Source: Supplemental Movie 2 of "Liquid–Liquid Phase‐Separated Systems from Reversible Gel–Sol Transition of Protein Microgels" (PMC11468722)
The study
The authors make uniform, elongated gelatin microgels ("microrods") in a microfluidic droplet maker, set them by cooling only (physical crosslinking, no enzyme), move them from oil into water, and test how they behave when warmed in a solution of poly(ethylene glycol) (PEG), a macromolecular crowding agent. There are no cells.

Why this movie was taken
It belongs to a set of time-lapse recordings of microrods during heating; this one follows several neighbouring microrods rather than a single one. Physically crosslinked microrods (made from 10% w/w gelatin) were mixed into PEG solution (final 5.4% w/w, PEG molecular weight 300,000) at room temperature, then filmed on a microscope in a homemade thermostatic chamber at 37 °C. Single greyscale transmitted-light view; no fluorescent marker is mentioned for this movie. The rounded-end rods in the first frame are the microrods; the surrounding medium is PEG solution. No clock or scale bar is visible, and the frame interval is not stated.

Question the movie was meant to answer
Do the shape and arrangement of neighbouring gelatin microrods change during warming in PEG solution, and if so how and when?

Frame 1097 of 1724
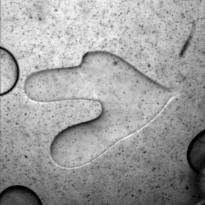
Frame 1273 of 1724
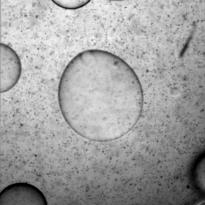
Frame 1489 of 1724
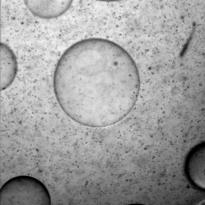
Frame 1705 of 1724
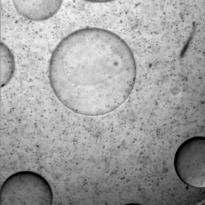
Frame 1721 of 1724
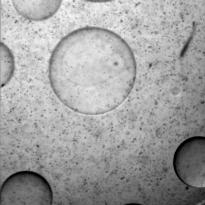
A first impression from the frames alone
A second interface front starts at a pinned site and sweeps through the finished drop while its outline hardly changes. Seen: the peak where the left and upper rods joined stays in place while the drop rounds. It becomes a faint arc, then a closed patch. The patch front advances steadily, passes a fixed speck and spans more than half the drop width by the end. The outer contour stays nearly circular with almost constant area, so the visible system is not static after rounding. Inference: gelatin may be wetting the chamber surface as a PEG film retreats, with the old contact acting as nucleus. The constant outline is a constraint: the foot can widen under an overhanging drop, but strong flattening should widen the outline too. A trapped PEG lens that spreads as it thins is an alternative. Neither is mentioned in the background.

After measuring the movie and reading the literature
Rounded gelatin drop may slowly wet chamber wall
In the one merged gelatin drop that is fully in view, a second, fainter edge starts near an old rod end and moves steadily across more than half of the drop's width while its outline hardly changes; the drop sticking to the chamber wall is the likeliest cause, but no test of that was possible.

What cannot be tested comes first: there is no z-stack, interference image or altered wall here, so wall contact is inferred, and from one drop.

Four gelatin rods melt, join and round into one drop in PEG solution. The paper's account of this movie ends there. The pixels show that something continues. A faint arc appears near frame 1190 at the upper left of the drop, closes into a ring and widens until the end. Its lower edge advances from 7 to 23 px from a fixed point between frames 1290 and 1715, at 0.040 px per frame with a residual of 0.31 px. Five of nine tracked directions give clean lines; the other four are unreliable. By frame 1696 the patch is about 52 px wide in a drop of about 85 px, while the outline's area changes by about 2%. The same detector gives a much weaker signal at a sham place, and no main-movie frames are frozen.

The first report needs two corrections. The hook is the left end cap of the upper rod, and it creeps before settling at about frame 1171. The arc forms about 6 px from it.

Wetting is the best explanation (about 65%). The front moves in the chamber frame against the drop's own slide of about 24 px, while faint interior texture drifts with the drop. The right rod's tip leaves a residue that stays put. Laws of t^0.5 and t^0.1 fit worse than a line.

Several results go the other way. None of four partly visible neighbours shows a patch. Movies 1 and 3 show none, although Movie 1 is frozen from about frame 1306 and Movie 3 barely varies. The drop slows only slightly as the supposed contact grows. Some directions accelerate, with exponents up to 1.73. A pre-melting ring in the rod was not clear after averaging, so contact inherited from the gel stage is unproven. A trapped PEG lens remains possible (about 17%).

The paper does not report the patch. Its figure of this movie, 2c(ii), leaves it unmarked, and it mentions wetting only at 2% PEG. The images of Figs 1, S1, S3 and S4 were not opened. Contact growth after film rupture under a settling drop is known (PMC8484436), and condensates wet ordinary slides (PMC10586374). What is left is one modest new instance, useful as a caution that this drop may not be a free sphere.

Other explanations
(a) PEG lens trapped between overlapping rods and pressed against the wall, about 17%. For: the left and upper rods overlapped in projection before joining; a lens held at a wall need not move with the drop. Against: it starts as a small ring and widens several-fold with no steady loss of edge contrast; an enclosed lens is expected to round up.

(b) Late-melting gel or a composition boundary inside the drop, about 8%. For: rods fused during melting. Against: the front moves opposite to the drop and its texture.

(c) Another object at a different depth overlapping in projection, about 7%. Against: it begins near the hook and grows from near zero; no object is seen arriving.

(d) Focus, drift, compression or display artefact, about 3%. Against: fixed wall marks, a continuous kymograph, no frozen frames, weaker sham score.

(e) Dissolution-fed island growth as in PMC8484436, included within wetting as an alternative route. Against: its islands follow b^2 or b^3 proportional to t over hours; exponent 0.5 fits three times worse than linear here.

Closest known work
Nearest opened: PMC8484436 (passages read). Same: a bridge or island forms under a settling drop and grows outward as the film between drop and wall ruptures. Differs: glycerol in oil, interference imaging, islands growing over hours with different laws.

PMC10586374 (passages read). Same: aqueous macromolecular condensates, including BSA-PEG droplets, wet common microscope surfaces; one protein condensate keeps spreading on bare glass beyond 10 min. Differs: contact angles, no internal front under a drop.

PMC9718839 (passages read): low-tension drops spreading as t^0.1; that law does not fit here.

PMC7413365 (abstract only): soap bubble rims spread at constant speed on wetted surfaces; loose analogue. PMC11919390 (abstract only): static condensate contact angles.

Left as new: one instance of a slow, near-linear internal front under a gelatin-rich drop in PEG, starting near a former microrod end.

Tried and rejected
Ring in the upper rod before melting as proof of earlier wall contact: suggestive in single frames, not clear after averaging, so it counts against inherited contact. Drop centring over the patch as evidence of adhesion: rejected because neighbours drift too. Lower-arc and width growth laws: the early left side catches the drop rim; these fits prefer exponent 1.5 (arc) and 0.75 (width), which disagree and are not relied on. Movies 1 and 3 as controls: weakened by frozen frames and by low temporal variation. The first outline fit failed before about frame 1440 and was replaced. Three literature searches were mostly unrelated.

